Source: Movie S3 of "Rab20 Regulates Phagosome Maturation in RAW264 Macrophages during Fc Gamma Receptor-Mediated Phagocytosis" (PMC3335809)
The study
The authors feed IgG-opsonized sheep erythrocytes (IgG-Es) to living RAW264 mouse macrophages expressing fluorescent Rab proteins, and film where the small GTPase Rab20 is during uptake and afterwards, compared with other membrane-traffic markers.

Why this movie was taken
It is one of the two-marker comparisons and corresponds to Figure 3. The cells co-express CFP-Rab20 (shown red) and fluorescent Rab7 (shown green), a late endosomal/lysosomal marker; yellow means both signals overlap. The caption says YFP-Rab7, but the label in the frames says GFP-Rab7. No mutant Rab is used. Left panel: phase contrast. Right panel: merged fluorescence of the same field. Inverted epifluorescence (widefield) microscope, temperature-controlled stage; images every 10 s. No clock or scale bar is visible in the supplied frames. The file has 629 frames but only about 84 distinct ones, so many are repeats.

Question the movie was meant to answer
Where are Rab20 and Rab7 while a macrophage takes up IgG-Es and afterwards, and how do their distributions compare over time?

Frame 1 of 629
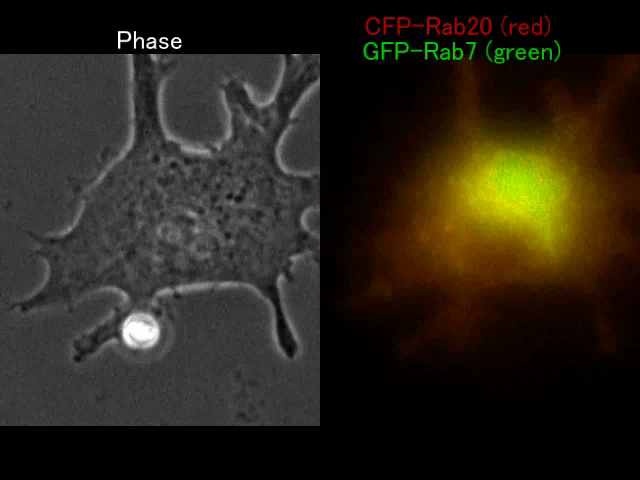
A RAW264 macrophage has caught an IgG-coated erythrocyte but has not visibly swallowed it: the red cell is still round and strongly refractile, sitting outside the main cell body against a thin protrusion. Fcγ receptors in the macrophage membrane bind the IgG; in such cells, their clustering triggers Syk and PI3-kinase signalling, and actin pushes a membrane cup around the target until it seals as a phagosome. The phagosome then matures by exchanging membrane with endosomes and lysosomes. Rab GTPases help direct this traffic, each recruiting its effectors to a membrane when GTP-bound. Rab7 typically arrives at the late, lysosome-fusing stage; when Rab20 arrives relative to it is what this movie tests.

For now both Rabs show their resting distribution. Rab7 is concentrated in the thick central region, where late endosomes and lysosomes usually gather, and Rab20 overlaps it there but also extends faintly into the thin periphery and protrusions. Some central overlap probably reflects cell thickness, since widefield light sums all depths, so it does not prove shared vesicles. Neither Rab visibly outlines the erythrocyte, giving a baseline before uptake. The spread, vesicle-rich cytoplasm and long processes suggest a healthy, adherent macrophage.

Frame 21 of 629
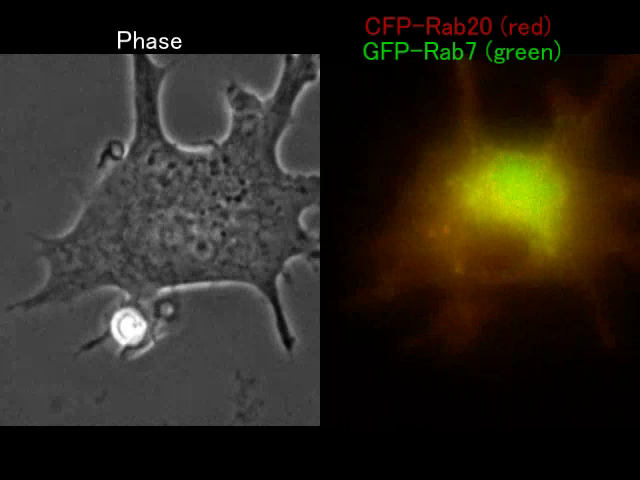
The macrophage is starting to build a phagocytic cup. Within roughly 20 s by the capture interval, a thin membrane sheet has spread along the far side of the still refractile erythrocyte, while the stubby process beside it has thinned to a spike. Actin polymerisation downstream of the Fcγ receptors probably drives the sheet, although actin is not labelled. The small ring next to the erythrocyte is probably a curled ruffle or a forming macropinosome. A similar fold curls at a distant cell edge, so not all the ruffling is aimed at the target.

Neither Rab outlines the cup. Faint Rab20 haze near it fits cytosolic or membrane signal in thin cytoplasm, and a few Rab20-containing puncta in the periphery are slightly clearer. Rab7 stays in its compact cluster, which now appears to sit beside the probable nucleus, seen as a dimmer zone, rather than simply in the thickest part of the cell. The cup is thus forming without obvious enrichment of either Rab.

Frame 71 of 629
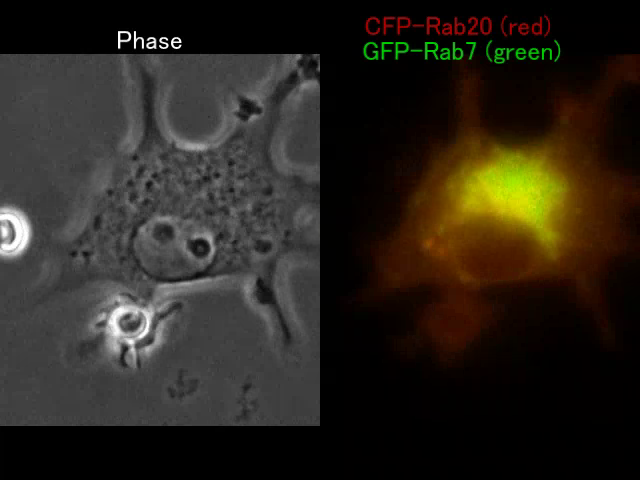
The macrophage is now wrapping the erythrocyte in active membrane. Over about 50 s, the small ring beside it opened into a broad curled ruffle and then drew out into dark folds, while more folds rose on its other sides. This makes a ruffle more likely than the macropinosome suggested earlier. Actin-driven extension from the bound Fcγ receptors probably continues, but closure cannot be judged: the erythrocyte still sits outside the cell body, and its darker centre may come from the focus shift that also sharpened the nucleus.

A diffuse Rab20 patch has become clearer around the erythrocyte, with only a weak Rab7 counterpart of the same shape. Without a distinct rim, both may simply lie in the thickening cytoplasm and folded membrane of the cup rather than being recruited. The nucleus, with two prominent nucleoli, matches the dim zone, confirming that the Rab7 cluster is juxtanuclear. Not all Rab7 stays there, however: a punctum carrying both Rabs, between the nucleus and the neck of the cup, has begun to shift toward that neck, perhaps an endosome moving to the uptake site. A second erythrocyte has drifted close but has not visibly attached.

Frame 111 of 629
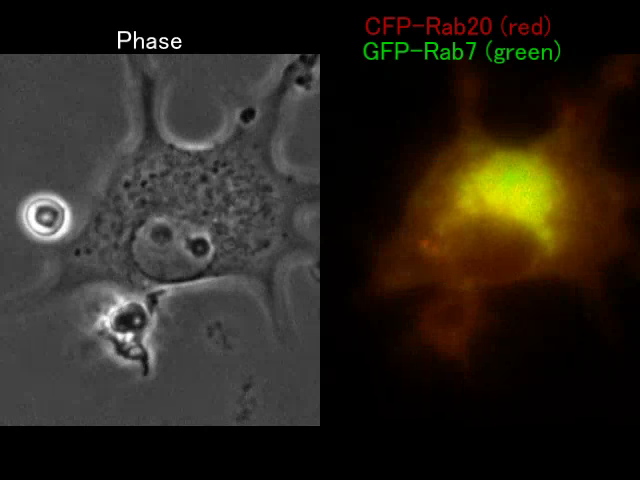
The macrophage has probably enclosed most of the erythrocyte, over roughly 40 s by the capture interval. The erythrocyte's bright refractile edge dimmed early in the interval, and its body then became dark, as expected when cytoplasm replaces medium around it. The nucleus stays about equally sharp and the free erythrocyte remains bright, so engulfment now explains the dark centre better than the focus shift I suggested earlier. Folds have merged into a ridge and a distal flap, and actin probably still drives them. Whether the cup has sealed cannot be seen.

The Rab20 patch now shows a dimmer centre with a faint, uneven rim. This fits Rab20 in the cup or nascent phagosome membrane, but the erythrocyte displacing Rab20-containing cytoplasm could look the same. The weak Rab7 haze has the same dim centre and no distinct rim, which favours displacement. The punctum carrying both Rabs has reached the neck of the cup but is still separate from the erythrocyte, so late-endosomal membrane is close by without visible delivery.

A process elsewhere has thinned and largely withdrawn. The second erythrocyte still tumbles, so it is not firmly bound.

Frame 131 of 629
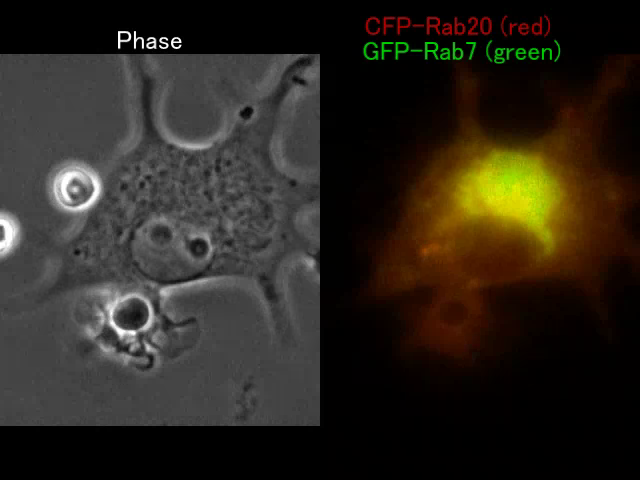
The macrophage now seems to hold the erythrocyte in a close-fitting cup or new phagosome. Within roughly 20-30 s by the capture interval, the erythrocyte's lobed, glinting interior has become a uniformly dark, rounder disc with an even border, consistent with more complete enclosure, though sealing still cannot be seen. Ruffling continues around it: a thin, fan-shaped sheet has spread from the cup's side over bare substrate while dark folds persist distally. Actin polymerisation probably outlasts the main wrapping step.

The hole in the Rab20 patch is now rounder and sharper and matches the erythrocyte, but its surround remains diffuse, without a bright rim. This favours Rab20-containing cytoplasm and folded membrane displaced by the erythrocyte over the rim enrichment I considered earlier. Rab7 remains juxtanuclear, so late-endosomal delivery is still not visible.

The second erythrocyte has moved against the macrophage's margin, possibly making first contact, but stays refractile and unwrapped.

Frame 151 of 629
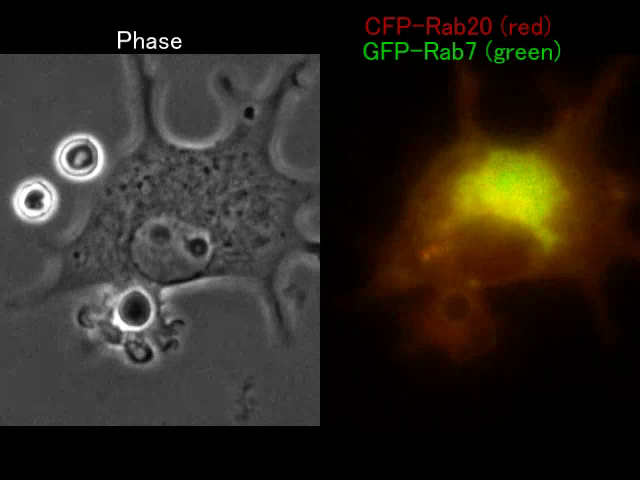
The macrophage is pulling back surplus membrane around the cup while keeping its close hold on the erythrocyte. The thin fan seen earlier collapsed early in this 20 s interval, leaving short curled folds, and the flap on the opposite side tightened into a loop. Ruffles typically fold back like this when actin turnover outpaces assembly. The distal loop could become a macropinosome, but closure is not visible. The erythrocyte stays dark and has shifted slightly toward the cell body, so inward movement may be starting.

A thin, faint rim has appeared around the erythrocyte, and it shows in both Rab signals in the same 10 s image. In Rab7 it stands out from weak haze; in Rab20 it is only slightly brighter than the strong haze around it. Early recruitment of both to the cup or phagosome membrane is therefore plausible, with no visible lead for Rab20, although Rab20's rim is too weak to separate from displaced cytoplasm. The punctum carrying both Rabs still sits between nucleus and cup and could be an endosome waiting to dock. Most Rab7 remains juxtanuclear.

The second erythrocyte has slid along and off the margin, so my suggested first contact did not produce firm binding.

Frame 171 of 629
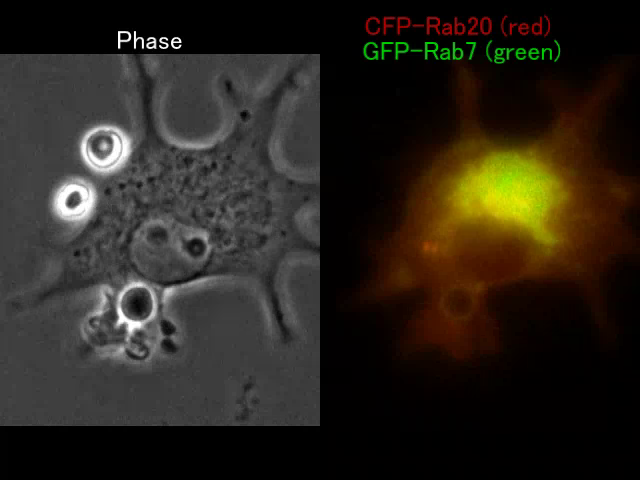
The macrophage is drawing the erythrocyte inward while its surplus cup membrane continues to fold up. Over roughly 20 s by the capture interval, the dark erythrocyte moved slightly closer to the nucleus, continuing the earlier shift. The folds beside it rounded into two compact, phase-dense knobs, and the distal loop crumpled, making it a less likely macropinosome. Actin disassembly and contraction probably drive this, though neither is labelled.

The rim around the erythrocyte is now a thin, nearly complete ring in both Rab signals, distinct from the diffuse Rab20 in the folds. This strengthens the case for both Rabs on the cup or phagosome membrane. The ratio of Rab7 to Rab20 on the ring has begun to exceed that of the nearby cytoplasm, so simple leakage of Rab20 light into the Rab7 image does not explain the Rab7 ring. The reverse leak, or image compression, could still exaggerate the fainter Rab20 rim. The punctum carrying both Rabs remains in the neck, and the gap between it and the ring is closing as the erythrocyte moves in, which would allow it to dock. The main Rab7 pool remains juxtanuclear.

Two free erythrocytes have drifted to the cell margin but remain refractile, without visible cups.

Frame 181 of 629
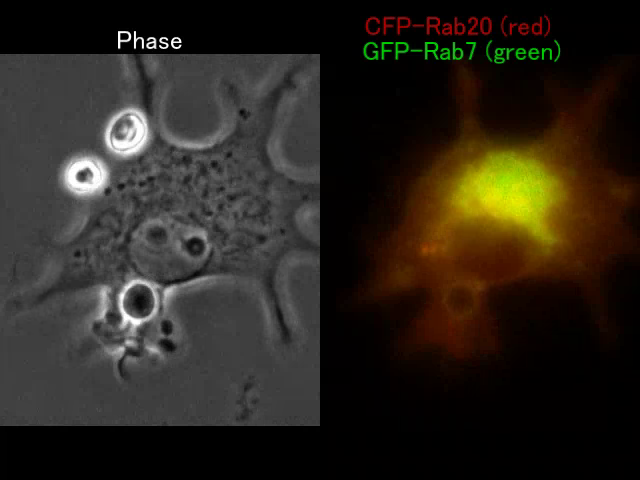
The macrophage continues to draw the erythrocyte in while its leftover cup membrane collapses. Over roughly 10 s by the capture interval, the dark erythrocyte edged toward the nucleus and became slightly oval along that direction. Contractile squeezing by the surrounding cup could do this, but a small tilt of the erythrocyte would look similar. The curled fold beside it condensed into dark knobs like those already on the opposite side, and the distal loop opened into a thin, hooked strand. That argues further against a macropinosome there and fits ruffles retracting as their actin disassembles.

The ring carrying both Rabs persists and moves with the erythrocyte, supporting an association with the cup or phagosome membrane, and its Rab7 signal is slightly stronger. The punctum carrying both Rabs now nearly touches the ring on its nuclear side, as a docking endosome would, but merging is not visible. The folds still hold diffuse Rab20, and most Rab7 stays juxtanuclear.

The two free erythrocytes shifted along the margin and stay refractile, so neither is firmly held.

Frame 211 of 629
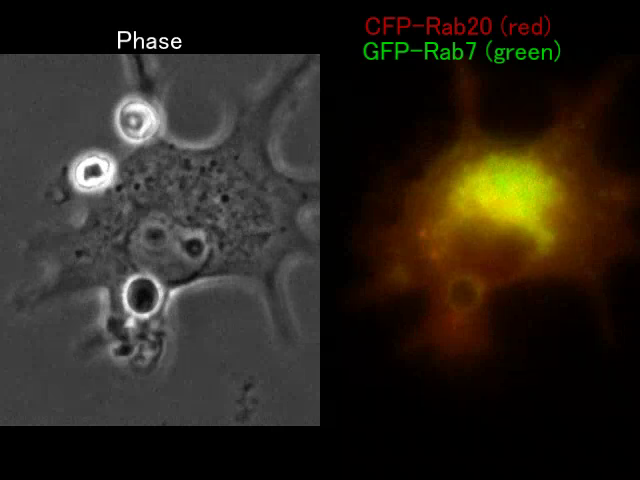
The phagosome membrane around the first erythrocyte is gaining Rab7 as the macrophage keeps drawing it toward the nucleus. Over roughly 30 s by the capture interval, the Rab7 ring brightened clearly and its Rab20 signal rose more modestly, while the cytoplasm beside it changed little. At the same time the punctum carrying both Rabs met the ring and no longer appears separate, leaving a brighter patch on that side. This fits a late endosome docking with, and perhaps fusing into, the young phagosome, although widefield images cannot show membranes joining. The Rab7 gain extends around the whole ring, so Rab7 from cytosol or smaller vesicles may also contribute. The main Rab7 pool is still juxtanuclear. Two Rab20 puncta beside the nucleus have separated, but neither visibly fuses with the ring.

Ruffling has not simply ended, as I implied: a thin, rounded sheet spread beyond the folds early on, then crumpled into a compact cluster, so actin probably still assembles there in bursts.

Both free erythrocytes now touch the opposite margin, where new dark folds have risen near one. This could be an early response to IgG, but neither erythrocyte is wrapped.

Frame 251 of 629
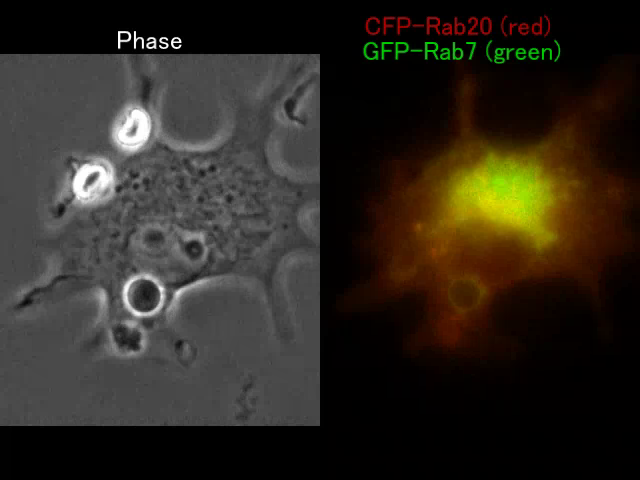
The macrophage has all but finished dismantling the ruffles around its first erythrocyte and is now responding to a second. Over roughly 40 s by the capture interval, the first erythrocyte changed from oval to round and its inward movement nearly stopped. This fits release of squeezing by the cup, perhaps after sealing, though a change in tilt could look the same. The distal folds shrank to a compact knob, with a small loop beside it, and the Rab20 haze there shrank with them.

The ring around the erythrocyte remains while those folds collapse, so it is probably phagosome membrane rather than folded cytoplasm. It carries both Rabs, and its Rab7 rise has slowed after the steep gain of the previous interval. A bright nub containing both signals persists on the side where the punctum met it, perhaps a docked endosome that has not fully merged. Most Rab7 stays juxtanuclear.

At the opposite margin, a dark ruffle beside the lower free erythrocyte, called the second target from here on, lengthened and then spread along its outer side, probably an early Fcγ receptor-driven cup. Neither Rab outlines it. Ruffles also rose at two margins without targets, so some actin activity is not target-directed.

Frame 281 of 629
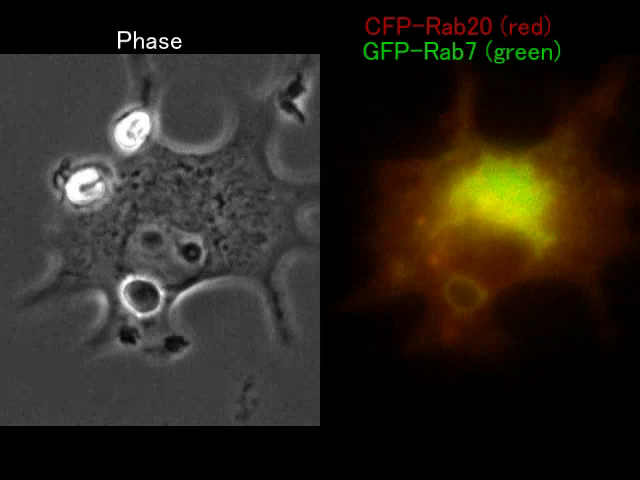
The macrophage is working on its second erythrocyte while the phagosome around the first keeps its coat. Over roughly 30 s by the capture interval, a thin sheet spread along the second erythrocyte's outer side, then curled into dark folds arching over it, and finally crumpled into a tight knot. This supports the early Fcγ receptor-driven cup suggested before, probably advancing in bursts of actin assembly and collapse. The erythrocyte stays refractile, so it is not enclosed, and neither Rab visibly outlines it.

The first erythrocyte has become slightly oval again without moving inward, so its earlier rounding was not lasting evidence of released squeezing or sealing. Its distal ruffles have shrunk to two dense knobs, and the Rab20 haze there has faded, yet the thin ring still follows the erythrocyte's new outline. That strengthens its assignment to phagosome membrane. The ring carries both Rabs with only a small further rise in Rab7, and the nub bearing both signals remains at its side, so the docked material has stayed with the phagosome. Most Rab7 remains juxtanuclear.

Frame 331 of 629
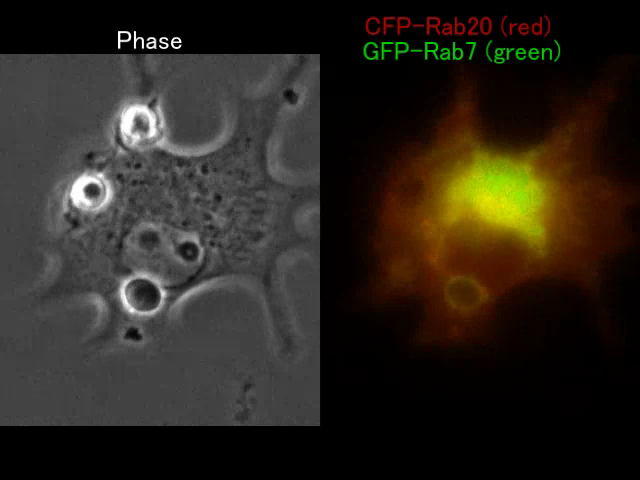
The macrophage is now enclosing its second erythrocyte, while a third may be starting to trigger a cup. Over roughly 50 s by the capture interval, the tight knot beside the second reopened into an angular sheet that reached toward the third, then crumpled, consistent with another burst of actin assembly and collapse. Meanwhile the second erythrocyte became rounder, moved slightly inward and gained a dark centre inside a narrowing bright rim. Wrapping explains this well, though tilting contributes and closure is not visible. Late in the interval, dark folds rose against the third erythrocyte, probably an early Fcγ receptor response.

A dim hole has opened in the cytoplasmic haze of both Rabs at the second erythrocyte, without a bright rim. As at the first target, this probably shows cytoplasm and folds displaced around it, before any clear recruitment.

The first erythrocyte stays in place and keeps its ring carrying both signals, although one of its two remaining ruffle knobs has vanished. This further supports a phagosome membrane. Neither Rab on the ring changed much, and most Rab7 remains juxtanuclear.

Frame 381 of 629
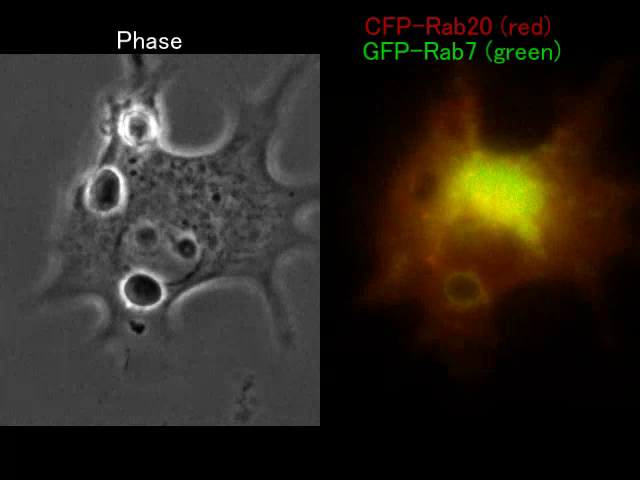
The macrophage has largely wrapped its second erythrocyte and is extending membrane around the third. Over about 50 s, the second erythrocyte's refractile body turned dark within 20-30 s, and a sheet at its outer side then flattened against the cell margin. The erythrocyte next moved slightly inward and became oval along the margin. Its darkening matches that of the first target and favours enclosure over tilt, although sealing is not visible; squeezing or tilt could explain the oval shape. Folds have also risen along the outer side of the third erythrocyte, which remains refractile and probably sits in an open cup.

The hole at the second erythrocyte is sharper in both Rab signals, but neither forms a bright rim there. At the first target, the rim likewise emerged only after darkening. That older ring persists with both Rabs in nearly unchanged proportion, so its composition is holding steady for the moment, and most Rab7 stays juxtanuclear. A punctum carrying both Rabs, between nucleus and ring, brightened, then faded without visibly fusing with either target.

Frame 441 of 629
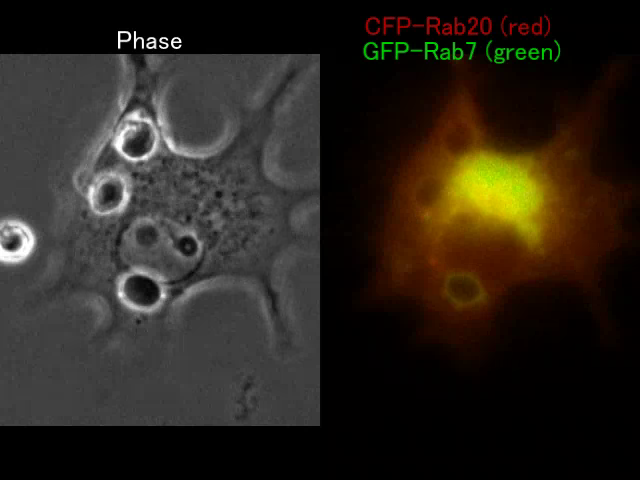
The macrophage is now enclosing its third erythrocyte while the oldest phagosome continues to mature. Over roughly 60 s by the capture interval, the scattered folds around the third erythrocyte merged into a smooth tapered process. The erythrocyte moved slightly inward and darkened, though glints suggest incomplete enclosure. A hole then sharpened in the haze of both Rabs there, so displaced cytoplasm remains the simplest explanation, although its outer edge is slightly raised in both signals.

The second erythrocyte lost its flattened outer sheet, became rounder and showed a smaller but still dark centre within a broader bright border. Tilt could explain the change of shape, and its persisting darkness still favours enclosure. A thin looped ruffle rose beside it late on. Its hole has at most a faint, uneven edge in either Rab, unlike the ring that formed at the first target within tens of seconds of darkening, so coat acquisition is not equally fast at every target.

The first phagosome's ring has gained a little more Rab7 while its Rab20 stays about level, although its last ruffle knob has nearly vanished. That fits gradual Rab7 gain rather than Rab20 loss; most Rab7 stays juxtanuclear. A Rab20 punctum nearby brightened and faded without visible fusion.

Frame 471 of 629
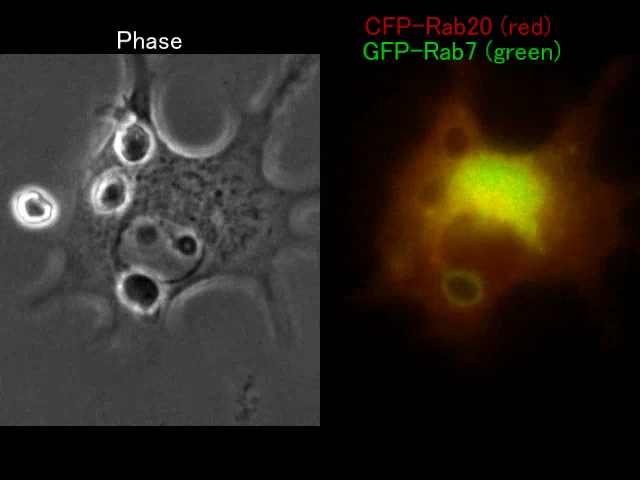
The macrophage is tightening its hold on the third erythrocyte while spare membrane beside the second folds back. Over roughly 30 s by the capture interval, the looped ruffle at the second was first drawn against it and then lost as a distinct fold. Soon afterwards, dark finger-like folds rose outside the third and crumpled into a small cluster. This again fits local bursts of actin assembly and collapse. The third erythrocyte lost some bright glints, gained a more even border and became slightly oval, favouring fuller wrapping, although sealing is not visible and tilt may contribute. The second keeps a dark centre inside its broad bright border, so it probably remains enclosed.

The hole at the third is now sharper than at the second in both Rab signals, but neither has a distinct ring. The first phagosome's ring is smoother, with slightly more Rab7 at a steady Rab20 level, while most Rab7 stays juxtanuclear. That contrast fits maturation proceeding separately at each target. A fourth erythrocyte has drifted closer but tumbles freely, without binding.

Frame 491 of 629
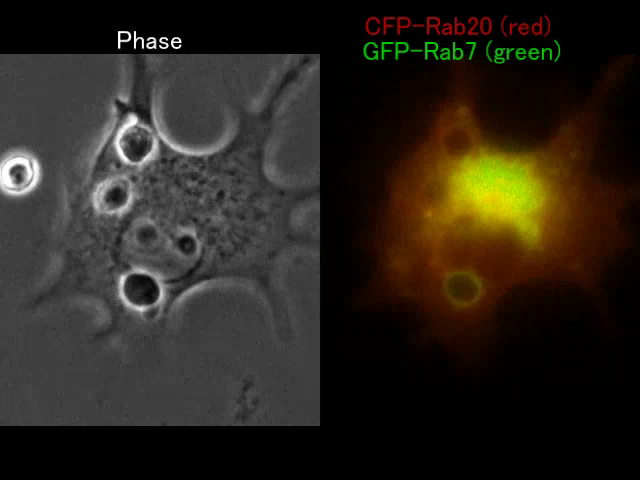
The macrophage is settling membrane around its third erythrocyte while the first phagosome becomes rounder and more sharply outlined. Over roughly 20 s by the capture interval, the finger-like folds outside the third target shrank to a short spike, and the cell edge beside it straightened into a long, smooth border. This fits ruffles being resorbed into a spread margin as their actin disassembles. The third erythrocyte became rounder but keeps a mottled interior, so sealing is still unproven.

The hole there has a faint, uneven rim in both Rabs, perhaps the start of the sequence seen at the first target, although cytoplasm squeezed between the erythrocyte and the cell edge could still explain it. The second erythrocyte keeps its broad bright border and has no distinct ring, so it lags despite earlier contact.

The first phagosome's ring is crisper, with both Rabs brighter in similar proportion, so its rounding or a small focus change explains this better than new recruitment. Most Rab7 remains juxtanuclear. The fourth erythrocyte drifted away unbound.

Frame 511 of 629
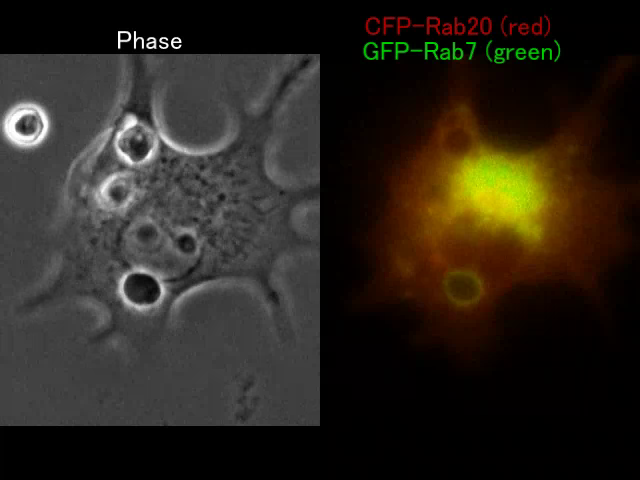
The macrophage has restarted membrane extension along the margin that faces its second and third erythrocytes. Over roughly 20 s by the capture interval, a small dark fold first rose beside the second erythrocyte, then a broad, thin sheet spread outward past both targets, bordered by a curved edge. The smooth margin I read as settling was therefore only a pause between bursts of probable actin assembly. Fcγ receptor signalling from either target could drive the sheet, but it spreads over bare substrate rather than closely around one erythrocyte.

The second erythrocyte's dark centre has shrunk within its bright, uneven border, and the third keeps a mottled interior, so sealing remains unproven at both. The third's rim remains faint in both Rabs, showing no clear progress beyond displaced cytoplasm.

The first phagosome has lost its last ruffle remnant, yet its ring persists with both signals. The ring is slightly oval and less crisp, so shape or focus probably contributed to its earlier sharpening; further Rab7 gain is not evident.

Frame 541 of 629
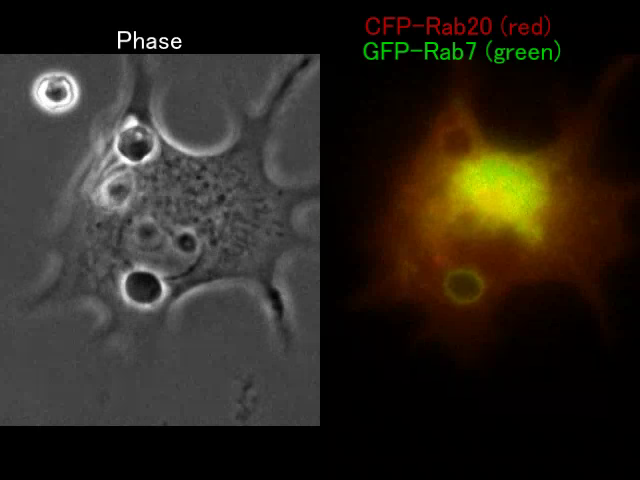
The macrophage is folding its newest membrane sheet back toward the second and third erythrocytes, completing another extension-and-collapse cycle. Over roughly 30 s by the capture interval, the curved edge first sharpened into a pointed loop reaching the second erythrocyte, then crumpled into several folds lying between the two targets. A faint, smoother margin remains farther out, so probably only the raised ruffle collapsed while a thin lamella stayed spread. Local actin disassembly and contraction would explain this.

The second erythrocyte has turned pale, its dark centre nearly gone, while the nucleoli stay sharp. Tilt, displacement out of focus, overlying folds or early haemoglobin loss could each do this, so phase contrast no longer reports its enclosure. The third keeps its mottled interior. Its hole still has only a faint edge, and neither target has gained a distinct ring of either Rab.

The first phagosome is slightly rounder and keeps its ring carrying both Rabs, with Rab7 marginally stronger and Rab20 unchanged. A small Rab20 punctum lies near it, but no fusion is visible. Its coat therefore persists independently of the renewed ruffling, while most Rab7 remains juxtanuclear.

